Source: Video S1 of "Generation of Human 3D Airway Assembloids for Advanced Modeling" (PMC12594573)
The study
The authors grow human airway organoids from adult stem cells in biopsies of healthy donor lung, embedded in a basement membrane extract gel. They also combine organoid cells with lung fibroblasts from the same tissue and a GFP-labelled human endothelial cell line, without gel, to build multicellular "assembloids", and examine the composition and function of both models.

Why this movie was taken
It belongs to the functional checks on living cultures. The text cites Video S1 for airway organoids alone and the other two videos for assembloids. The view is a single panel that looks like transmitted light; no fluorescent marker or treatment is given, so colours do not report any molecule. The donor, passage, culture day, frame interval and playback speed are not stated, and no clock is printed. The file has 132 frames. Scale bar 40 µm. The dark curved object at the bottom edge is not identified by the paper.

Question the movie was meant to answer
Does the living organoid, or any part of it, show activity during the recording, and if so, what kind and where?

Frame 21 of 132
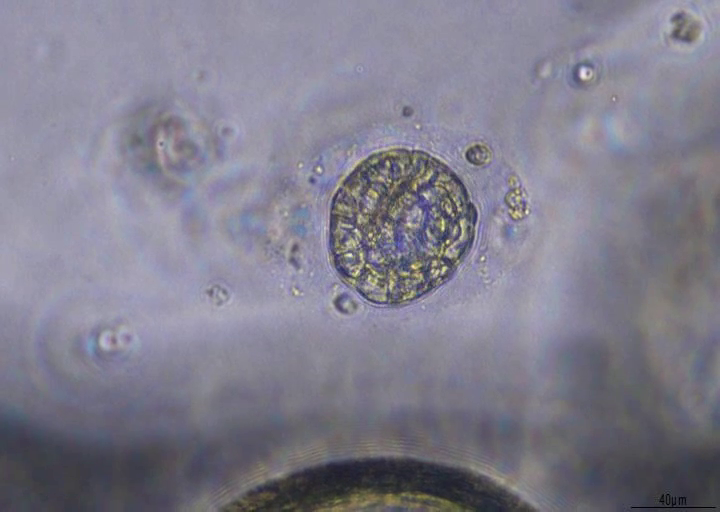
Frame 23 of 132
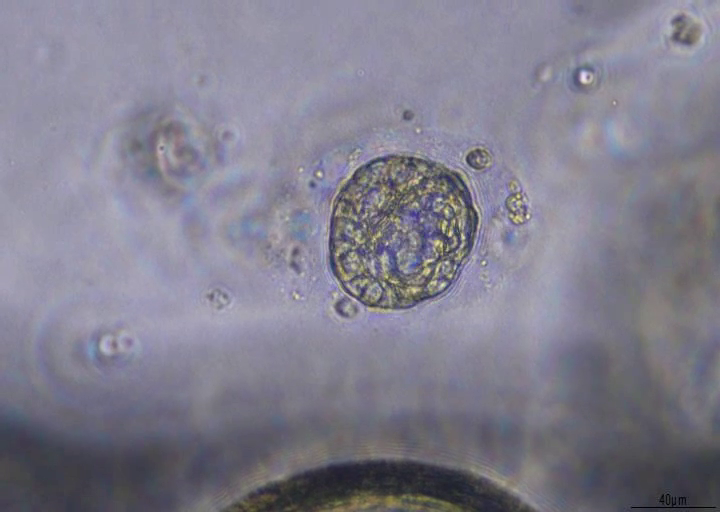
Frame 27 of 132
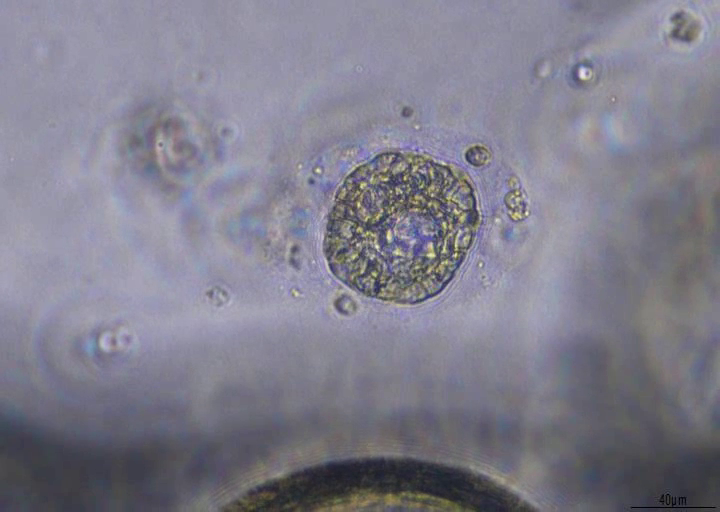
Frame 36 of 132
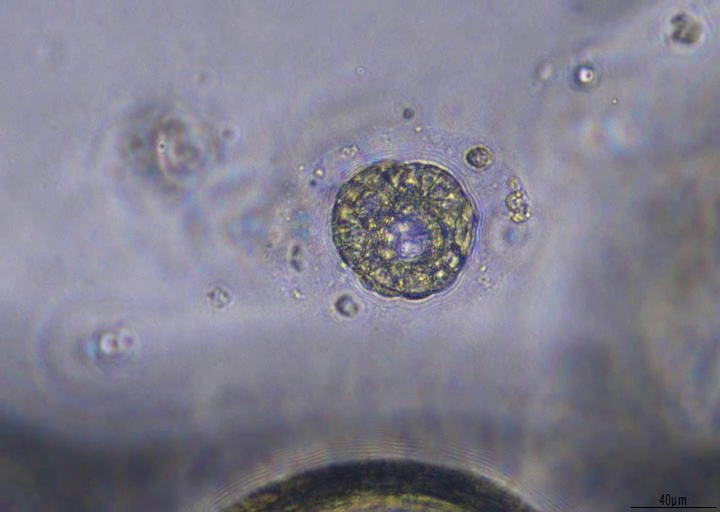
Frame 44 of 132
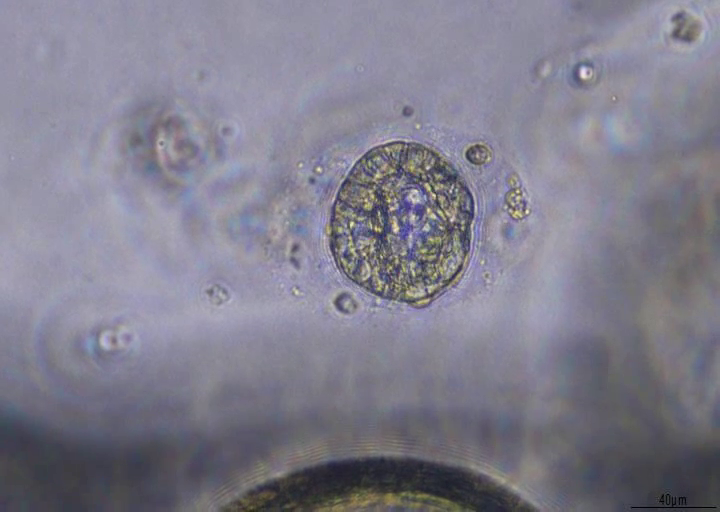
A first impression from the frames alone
Rotation is slow from long to short profile and fast from short to long, as if the organoid climbs and falls over a barrier twice per turn. Seen: short views fall near frames 16, 38, 61, 81-82, 105 and 126. Long views fall near 25, 44-46, 69, 87-90 and 113. Long-to-short therefore takes about 13-15 frames and short-to-long about 6-9, in every half-turn that can be timed. Cells in view are also replaced faster during lengthening, so outline shape alone does not produce the asymmetry. Inference: drag that depends only on orientation should slow the body equally on both sides of the long or short view. Slow approach and fast departure instead suggest a restoring torque that opposes the motor and then helps it. If the optical axis is vertical, a long profile means the long body axis lies flat and a short profile means it stands upright. An elongated organoid slightly denser than its fluid and resting on a pocket floor would be slow while being stood up and fast while tipping over. A pocket that is flatter along the optical axis and squeezes the upright organoid elastically would give the same phase. The earlier explanation of simple resistance from a tight pocket is therefore incomplete.

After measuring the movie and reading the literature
A spinning airway organoid stalls and lurches twice per turn
One slightly elongated human airway organoid rolls over and over as a near-solid body, and in all five half-turn cycles recorded it turns about two to three times faster while its outline lengthens than while it shortens; why is not settled.

The tests that would settle the cause cannot be run on this movie, and the one available comparison did not separate the two leading causes. What can be settled is the motion of one organoid over about three turns.

It rolls about an axis lying roughly left-right in the image, almost as a solid: the same cells return after 44-45 frames with a texture correlation of 0.44-0.47, above the 0.29 between consecutive frames. The first reader noticed that the outline shortens slowly and lengthens fast. That holds in 5 of 5 cycles: 13-16 frames against 6-10.

An irregular body cut by an off-centre focal plane could show this while turning steadily, so I measured speed from the cells. Angular speed rebuilt from texture matches is 11-16 degrees per frame in lengthening and 5-6 in shortening, again in 5 of 5 cycles, and 4 of 4 separate windows agree. Synthetic bodies turning steadily give ratios near 1; stretched texture gives 0.83-0.91, with a false twofold part of up to 0.15 against the measured 0.54. The turning is uneven, although the exact ratio is uncertain: fast pairs are often untrackable, and window estimates scatter.

The fastest orientation precedes the longest by 42-44 degrees in 3 of 3 turns. A restoring torque predicts 45; drag symmetric about the long axis predicts 0 or 90. This favours the reader's climb-and-fall picture, but drag is not excluded, as the reader argued it was. Only the ratio of torque to drag is seen, and a drag minimum tilted in the pocket fits equally. Against a smooth barrier, the twofold curve leaves 38% of speed variance unexplained, a hesitation recurs in one half-turn only, and the body centre shows no clear drop during fast arcs. Gravity would need turns of seconds to perhaps a minute by my rough estimate, and there is no clock. Whether cilia drive the turning is also untested; the paper's figures show scattered ciliated cells.

The other two movies show non-rotating assembloids. The paper mentions motility in the matrix only, and no figure viewed plots movement. The nearest paper opened reports stable 3D rotation of ciliated airway tissue in hydrogel; speed locked to orientation within each turn is what remains new, with the caution that a 2022 paper on rotating airway organoids could not be opened. Decisive tests: a timed recording with the dish on its side, and softening the gel.

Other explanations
1. Oblique or irregular pocket giving tilted drag with no restoring torque, about 35%. For: fits equally well; half-turns differ in detail; outline and halo are irregular. Against: needs a tilt near 45 deg by chance.
2. Uneven drive from patches fixed on the body, about 10%. For: ciliated cells are scattered unevenly in the paper's organoids (Fig. 2C). Against: one patch meeting one side of the pocket should give mainly a once-per-turn term, measured 0.09 against 0.54. Two opposed patches are not excluded.
3. Projection, off-axis section or direction-dependent texture at constant speed, about 5%. Against: uniform synthetic bodies give ratios 1.01-1.06, and with stretched texture 0.83-0.91 and a twofold part of at most 0.15. Not every body geometry was simulated.
4. Pulsation, under 3%. Against: texture and outline return together after one turn.
5. Uneven frame timing or splices, under 3%. Against: locked to orientation in 5 of 5 cycles; nearby debris stays in place.

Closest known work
Nearest opened: PMC12467051 (AggreBots, read by keyword). It states that apical-out airway tissues embedded in hydrogel make stable 3D rotation linked to ciliary beat frequency, and reports average rotational speed on a flat surface. Same: airway tissue turning as a body in gel. Left as new: speed within a turn, locked to orientation.
PMC10903482 (opened): mammary alveoli rotate persistently at nearly constant velocity by cell migration. Differs: no orientation-dependent slowing in the passages read.
PMC7903752 (opened): pancreas and cholangiocarcinoma organoids, uniform rotation of the epithelial layer. Differs likewise.
PMC10762242 (opened): nothing on rotation in the passages returned; it lists Wijesekara 2022, iScience, "Engineering rotating apical-out airway organoid", probably the most relevant earlier work, which I could not find or open.
PMC5364668 (not opened; abstract only): nasal spheroids with outward cilia.

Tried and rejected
Two segmentations were discarded: one clipped the top, one caught a neighbouring round body; the third overlays correctly.
Half-turn mirror test: no clear diagonal, probably because the focal section misses the axis; it gave no independent angle.
Clock from diffusion: mean-square displacement of 20 spots is nearly flat from lag 1 to lag 60 (e.g. 0.6 to 0.8 px2), so they are held and give no clock.
Torque against drag by fit: undecided, R2 0.62 and 0.61.
Centre motion: about 9 px range in y with no clear drop during fast arcs; this does not support falling, but height along the optical axis cannot be seen.
Stretched-texture control: it does create a false modulation, 0.08-0.15, so part of the measured 0.54 could be bias.

